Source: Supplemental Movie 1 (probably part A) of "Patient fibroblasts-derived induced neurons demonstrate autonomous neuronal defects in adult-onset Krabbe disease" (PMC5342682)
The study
The authors convert skin fibroblasts from healthy people and from two patients with adult-onset Krabbe disease (mutations in the lysosomal enzyme gene GALC) directly into induced neurons, by lentiviral knockdown of PTBP1. They then compare the cells, including their lysosomes and mitochondria.

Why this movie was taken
It belongs to a set of three live recordings, one of a healthy-control induced neuron (A) and one from each patient (B, KD1; C, KD2). The file carries no label; by file order this is most likely the control, but that is not certain. Cells were transfected with Mito-GFP (green, labels mitochondria) two days before imaging and incubated with Lysotracker-Red (lysosomes); only the green channel, marked W=523, is seen in the frames shown. Single panel, DeltaVision fluorescence microscope, one frame every 3 s, 61 frames, about 3 min by the printed clock. Scale bar 15 µm. No psychosine treatment is mentioned for this set.

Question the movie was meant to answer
What do the mitochondria look like in this live cell, how are they distributed, and do they move or change over a few minutes?

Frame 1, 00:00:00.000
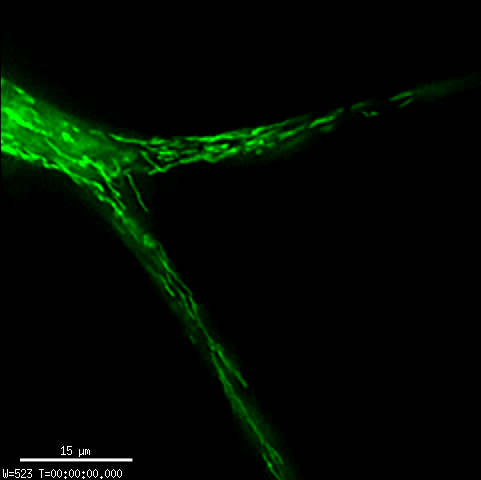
This cell is a skin fibroblast pushed toward a neuronal fate by PTBP1 knockdown, and it is probably the healthy control. The thick region, probably the edge of the soma, divides into two processes, and Mito-GFP shows mitochondria running from it into both. In neurons generally, kinesin and dynein carry mitochondria along microtubules while fission and fusion set their length, placing ATP supply and calcium buffering where they are needed. GALC loss lets psychosine, a toxic lipid, build up, which could disturb this system; the movie provides a live view of mitochondrial shape and movement for comparison with patient cells.

At the start the network looks healthy in form: most mitochondria are thin tubules, several micrometres long, with few round fragments. They lie parallel to each process, as expected if they follow microtubule bundles, though the narrow space would also align them. The descending process holds long, slender tubules, and one about 6 µm long lies alone at the fork. The other process is densely packed near its base, then thins to short, separate mitochondria and finally to faint, diffuse signal, so its far end is either poor in mitochondria or out of focus. The haze in the thick region is probably out-of-focus mitochondria or unimported GFP. One frame cannot show movement.

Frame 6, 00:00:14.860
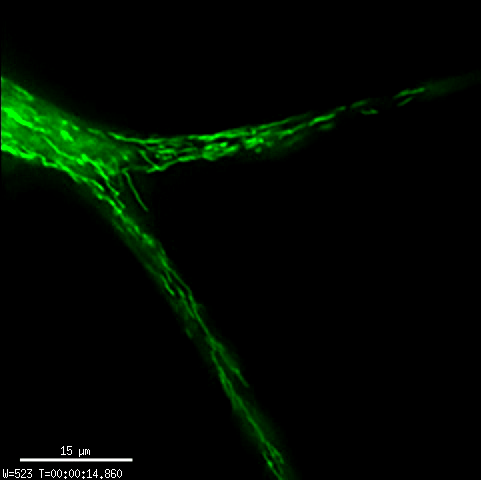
Most mitochondria are holding their positions over these 15 seconds, with only local adjustments. The long tubules in the descending process keep their shape and alignment, which suggests they are docked or tethered. In neurons generally, many mitochondria are stationary at any moment and only a fraction travel; in axons, 60–90% are reported stationary (PMC8216566).

The clearest movement is near the far end of the other process, where the outermost mitochondrion's tip reaches about 1.7 µm farther from the soma while its inner end follows by about 1.2 µm. That averages just over 0.1 µm/s, slower than typical sustained kinesin runs, so it may be a slow pull with some stretching along a microtubule. Just behind it, a bent mitochondrion starts to straighten, probably through tension or flexing. The lone tubule at the fork keeps its outer tip in place while its inner end curves toward the soma.

The rounded patch in the descending process resolves into short tubules, and clusters in the other process look brighter. A slight focus change could explain both, so neither is good evidence for fission or fusion.

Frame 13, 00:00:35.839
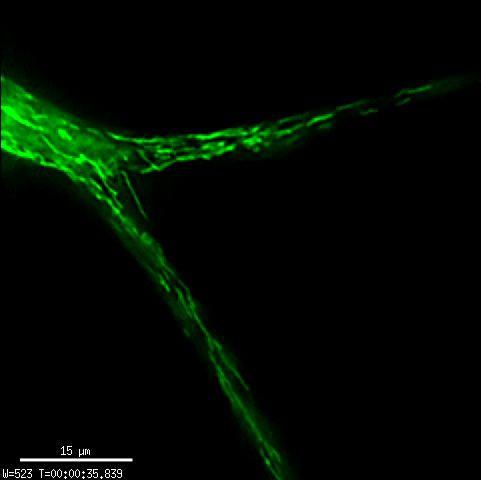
A single mitochondrion at the fork is now stretching outward while most of the network stays parked. The lone tubule, whose outer tip had stayed put, pushes that tip about 1 µm farther from the soma, starting near 20 s, at roughly 0.07 µm/s. Its inner end moves little and loses its hook, so the tubule straightens as if pulled from its leading tip. A motor working against a tether at the inner end would probably do this, though sliding of its microtubule track could too.

A faint, blurred strand that ran from that inner end toward the tubule lining the base of the other process dims and no longer reaches the lone tubule, leaving a short gap. This could be a parting of two touching mitochondria, a fission, or a strand slightly out of focus.

Farther along that process, a short mitochondrion now appears joined to a segment nearer the soma, but overlap could mimic fusion. The outermost mitochondrion keeps travelling outward, by another 1.1–1.4 µm, so its movement is sustained rather than one brief pull. In the descending process one long tubule also begins to creep outward, by about 0.7 µm from near 24 s, while its neighbours barely move, consistent with docking.

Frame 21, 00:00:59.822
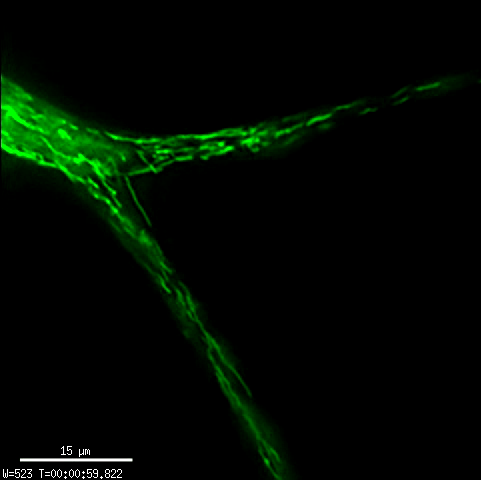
A mitochondrion at the base of the far-reaching process now sends a thin extension back toward the soma and bridges the gap at the fork. The tubule was still until about 45 s, then advanced roughly 2 µm within several seconds, a few tenths of a µm/s and within the range of motor-driven movement. The extension is fainter than the mitochondrion behind it, which suggests that a motor is pulling out a narrow tubule. It runs beside the remnant of the blurred strand rather than along it, so it is probably a new extension. It meets the inner end of the lone tubule, though contact is not proof of fusion.

Further along the lower edge of the same process, a tubule that had been continuous parts near 0:50, leaving a gap of about 0.7 µm and a short fragment. This is a candidate fission, though overlapping ends sliding apart or leaving focus would look similar.

The lone tubule now slides outward at both ends, by about 1 µm, so any inner tether has yielded. The long tubule in the descending process also creeps outward by about 1 µm more while its neighbours stay put, arguing against stage drift; motors or microtubule sliding could explain both.

The outermost mitochondrion advances another 1–1.5 µm and separates from the segment behind it, by fission or simply by parting from an overlapping neighbour.

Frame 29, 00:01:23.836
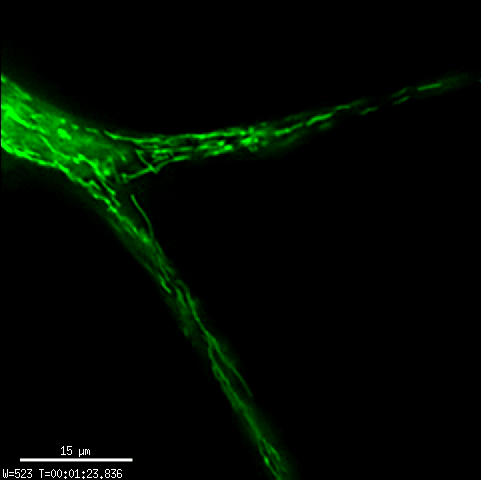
The link at the fork gives way, and the lone mitochondrion moves out toward the descending process. Until about 1:15 its inner end stays against the thin extension, which reaches farther toward the soma. By 1:21 the two have parted, and the extension has shortened and thickened, ending in a small knob. Both sides draw back together, suggesting tension across a shared attachment, but this could be fission, a broken tether or the end of simple contact. It gives no support for lasting fusion.

Once free, the lone tubule's inner end moves about 2.5 µm, initially near 0.3 µm/s, while its outer tip advances only about 1.5 µm. The tubule shortens slightly and bows, so elastic recoil probably adds to motor-driven transport. Its tip now meets tubules in the descending process, though overlap could mimic contact.

On the lower edge of the other process, the short fragment left by the earlier break shrinks and is no longer seen by about 1:18, widening the gap to about 2 µm. It may have moved out of focus or merged with a neighbour, so this does not settle whether the break was fission.

Elsewhere, the outermost mitochondrion and the tubule that crept along the descending process have nearly stopped, consistent with intermittent transport in a mostly docked network.

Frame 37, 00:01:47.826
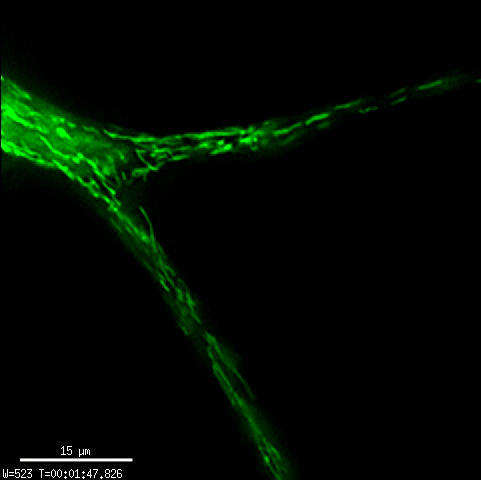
The lone mitochondrion completes this run and pauses at the mouth of the descending process. Its inner end travels another 1.7–2 µm, mostly before about 1:39, averaging just over 0.1 µm/s, then stops. This slowing after release fits recoil relaxing into slower motor transport and then a halt or docking. The tubule that had bridged the fork keeps shortening, by about 1.4 µm, and leaves short, faint strands near the soma. These could be pinched-off remnants or separate mitochondria. By the end it carries a small side spur, possibly a new motor-pulled tip or an overlapping neighbour.

Midway along the descending process, a strand that had seemed continuous thins from about 1:39 and opens into a gap of over 1 µm. A short piece, just under 2 µm long, remains on the soma side of the gap, and the mitochondria behind it look shorter and more kinked. This is another candidate for fission, though overlapping tubules sliding apart or leaving focus would look similar. Farther out, the creeping tubule gains only about 0.7 µm, and most other mitochondria stay put.

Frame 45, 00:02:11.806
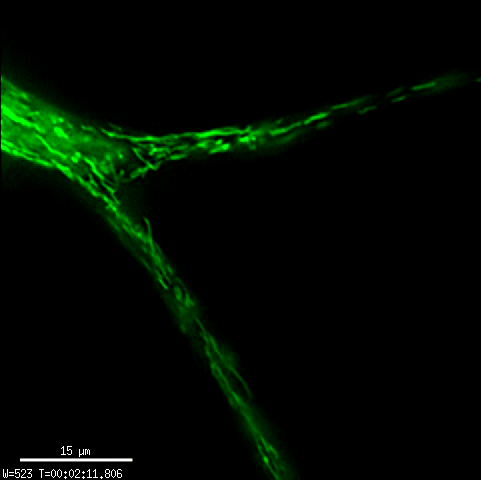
Two mitochondria that had crept outward now move back toward the soma, while the lone tubule resumes its outward trip, so transport here runs in both directions. The lone tubule rests until about 1:56, then its inner end slides another 1.5 µm or so into the descending process at roughly 0.1 µm/s. The earlier stop was therefore a pause rather than stable docking.

In the descending process the short piece left beside the recent gap stays isolated until about 2:06. It then slides outward by roughly 1 µm, meets the tubule beyond and closes the gap, opening a new one behind it on its soma side. The piece has thus changed neighbours, which would fit fission followed by fusion, but contact or refocusing would look similar. The outward movement suggests a motor pull or microtubule sliding; which motor is unknown, because the track's polarity is not seen. Just soma-ward, a small loop forms, perhaps a curled mitochondrion or overlapping tubules. Farther out, the creeping tubule's fading tip retreats about 0.5 µm.

At the fork, the retracted tubule re-extends over 1 µm toward the soma and meets short strands there, while its side spur fades. The outermost mitochondrion of the other process also slips back just under 1 µm. Most others stay put.

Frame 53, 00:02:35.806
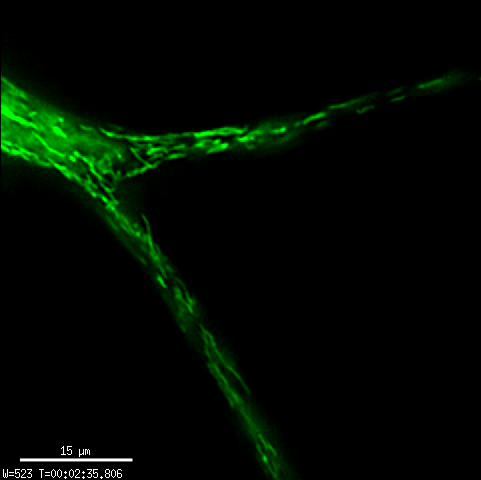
The mitochondria are shuttling back and forth over short distances, with little net delivery along either process. The lone tubule, which had been heading outward, slips about half a micrometre toward the soma. The outermost mitochondrion of the other process more than recovers its recent retreat by moving about 1.1 µm outward. Such reversals suggest opposing kinesin and dynein pulls or elastic tethers, though microtubule sliding could contribute.

In the descending process, the thin strand that had joined the outer tubule draws another 1 µm or more outward, so the gap on its soma side widens. It still looks continuous with the outer tubule, which would fit fusion but does not prove it. Nearer the soma, one slender tubule pulls its outer end back by about 1 µm. Beside it, a short mitochondrion loses its faint soma-ward tail near 2:24 and becomes a compact, bright rod while its outer end stays almost in place. This could be contraction, fission or a focus change.

Midway along the other process, a seemingly continuous mitochondrion opens a gap of up to about 1 µm, a candidate fission, though overlapping neighbours could simply have parted. At the fork, the re-extended tubule still touches nearby strands only intermittently.

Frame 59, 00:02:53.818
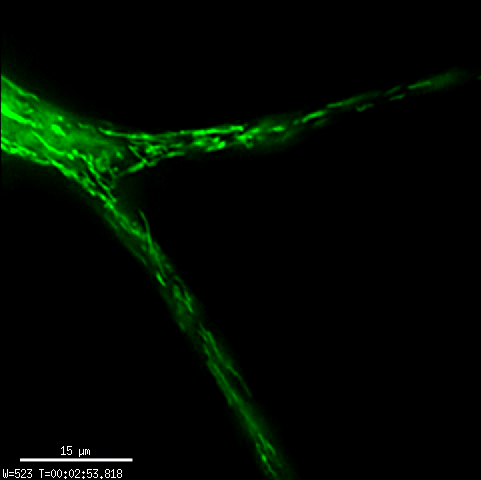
The network spends this last stretch mostly parked, with the same back-and-forth movements as before. The outermost mitochondrion of the far-reaching process slips about 1.5 µm toward the soma, more than cancelling its last advance. Repeated reversal over such a short range fits opposing motors or an elastic tether better than long-distance delivery. The lone tubule edges only about half a micrometre soma-ward, and part of that is a slight shift of the whole cell, so it has effectively paused.

At the fork, the thicker body of the re-extended tubule draws back, and its contact with the soma-side strands is reduced to a faint, thin thread, again favouring a transient tip over stable fusion. Along the upper edge of the other process, two aligned tubules now look nearly continuous, though end-to-end contact would look the same. The short rod in the descending process persists, making a brief focus fluctuation less likely, but contraction and fission remain possible. The mitochondria stay mainly tubular, with no sign of widespread fragmentation.

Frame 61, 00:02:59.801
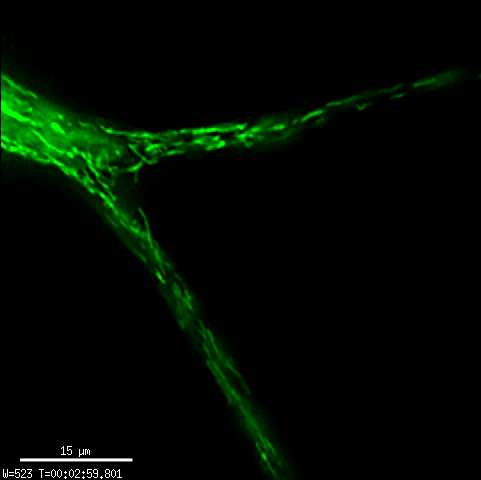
A mitochondrion at the fork sends out a new side branch in the last few seconds, showing how quickly these organelles can be reshaped while the rest of the network stays docked. The branch is absent at 2:56.8, but by the final frame it is about 1–1.5 µm long and points toward the descending process. That implies roughly 0.4 µm/s, a plausible speed for a motor drawing out a thin tubule, although a neighbour swinging into focus could look similar. It resembles the spur seen here earlier, so it may also be short-lived.

In the far-reaching process, the outermost mitochondrion moves outward again by about 0.7 µm, while two mitochondria behind it now look joined, by fusion or overlap. The lone tubule's small soma-ward slip is mostly the slight shift of the whole cell.

Over three minutes, mitochondria stay mainly tubular and aligned, with a few making short, reversible excursions. Lasting fission or fusion remains unproven.

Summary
In neurons generally, kinesin and dynein move mitochondria along microtubules, tethers hold them in place, and fission and fusion set their length. In this cell, Mito-GFP shows mostly thin tubules aligned along two processes. Most kept their positions throughout, consistent with docking.

The clearest traveller was a lone tubule at the fork. It straightened and stretched outward from about 0:20 and slid outward by 1:00. By 1:21 it had parted from a thin extension of a neighbour, which had advanced from about 0:45. It then moved into the descending process, paused from about 1:39 to 1:56, moved on, and later slipped back slightly. Its net shift was roughly 6 µm relative to the cell, which itself moved by about 1 µm.

The outermost mitochondrion of the other process advanced about 4.5 µm by 1:47, nearly all of it in the first minute, then shuttled by about 0.7–1.5 µm. A gap opened midway along the descending process from about 1:39. The short strand left beside it slid outward and closed it near 2:09, opening a gap on its own soma side that remained to the end. A lower-edge tubule of the other process had parted near 0:50. A side branch appeared at the fork after 2:56.8. Motors, elastic tethers and microtubule sliding could all contribute.

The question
The movie answers this partly. Shape and distribution are clear at 0:00 and still at 2:59.8: mitochondria are mainly elongated and parallel to the processes, dense in the thick region and at the base of the far-reaching process, and sparse farther out. They do move and change shape: comparing 0:35.8 with 1:47.8 shows the lone tubule relocating, and 2:11.8 to 2:59.8 shows short reversals. Most stay put, and there is no widespread fragmentation. This fits the authors' legend, which describes control mitochondria as elongated strings.

Lasting fission or fusion is not resolved, because overlap and focus changes look similar. One unlabelled cell, with its identity uncertain and only part in view, cannot show a disease effect.

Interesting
First, mitochondria at the fork put out thin extensions and branches that often withdraw (about 0:45–1:21 and 2:11–2:53), with another branch emerging at 2:56.8–2:59.8. They may be motor-drawn tubules that probe for partners or tracks; in other mammalian cells, KIF5B extends and retracts such tubules along microtubules (PMC7478960). In the paired Lysotracker recording of this cell, a lysosome lies within 1 µm of the last branch's tip, perhaps by chance. I am fairly confident of the extensions, less so of the mechanism. Imaging with labelled microtubules, kinesin-1 inhibition and matrix photoactivation would test pulling and fusion.

Second, the lone tubule moved fastest just after parting from its neighbour, and both ends drew back. This suggests stored tension across a tether, with moderate to low confidence. Laser cutting of similar contacts, with an ER or outer-membrane marker, would test for recoil and the tether's nature.

Third, midway along the descending process, long strands gave way to a gap and shorter, more kinked mitochondria by 1:47.8, and a gap persisted although its position shifted. The paired recording shows a nearly stationary lysosome beside the break before and after it opened. In HeLa cells, lysosomes were present at just over half of mitochondrial divisions, although most contacts did not lead to division (PMC8429648). The change here could be local fission, reduced tension or light stress; confidence is low because of focus. Rapid z-stacks with labelled Drp1 and lysosomes, a membrane-potential dye and lower light doses would separate these.

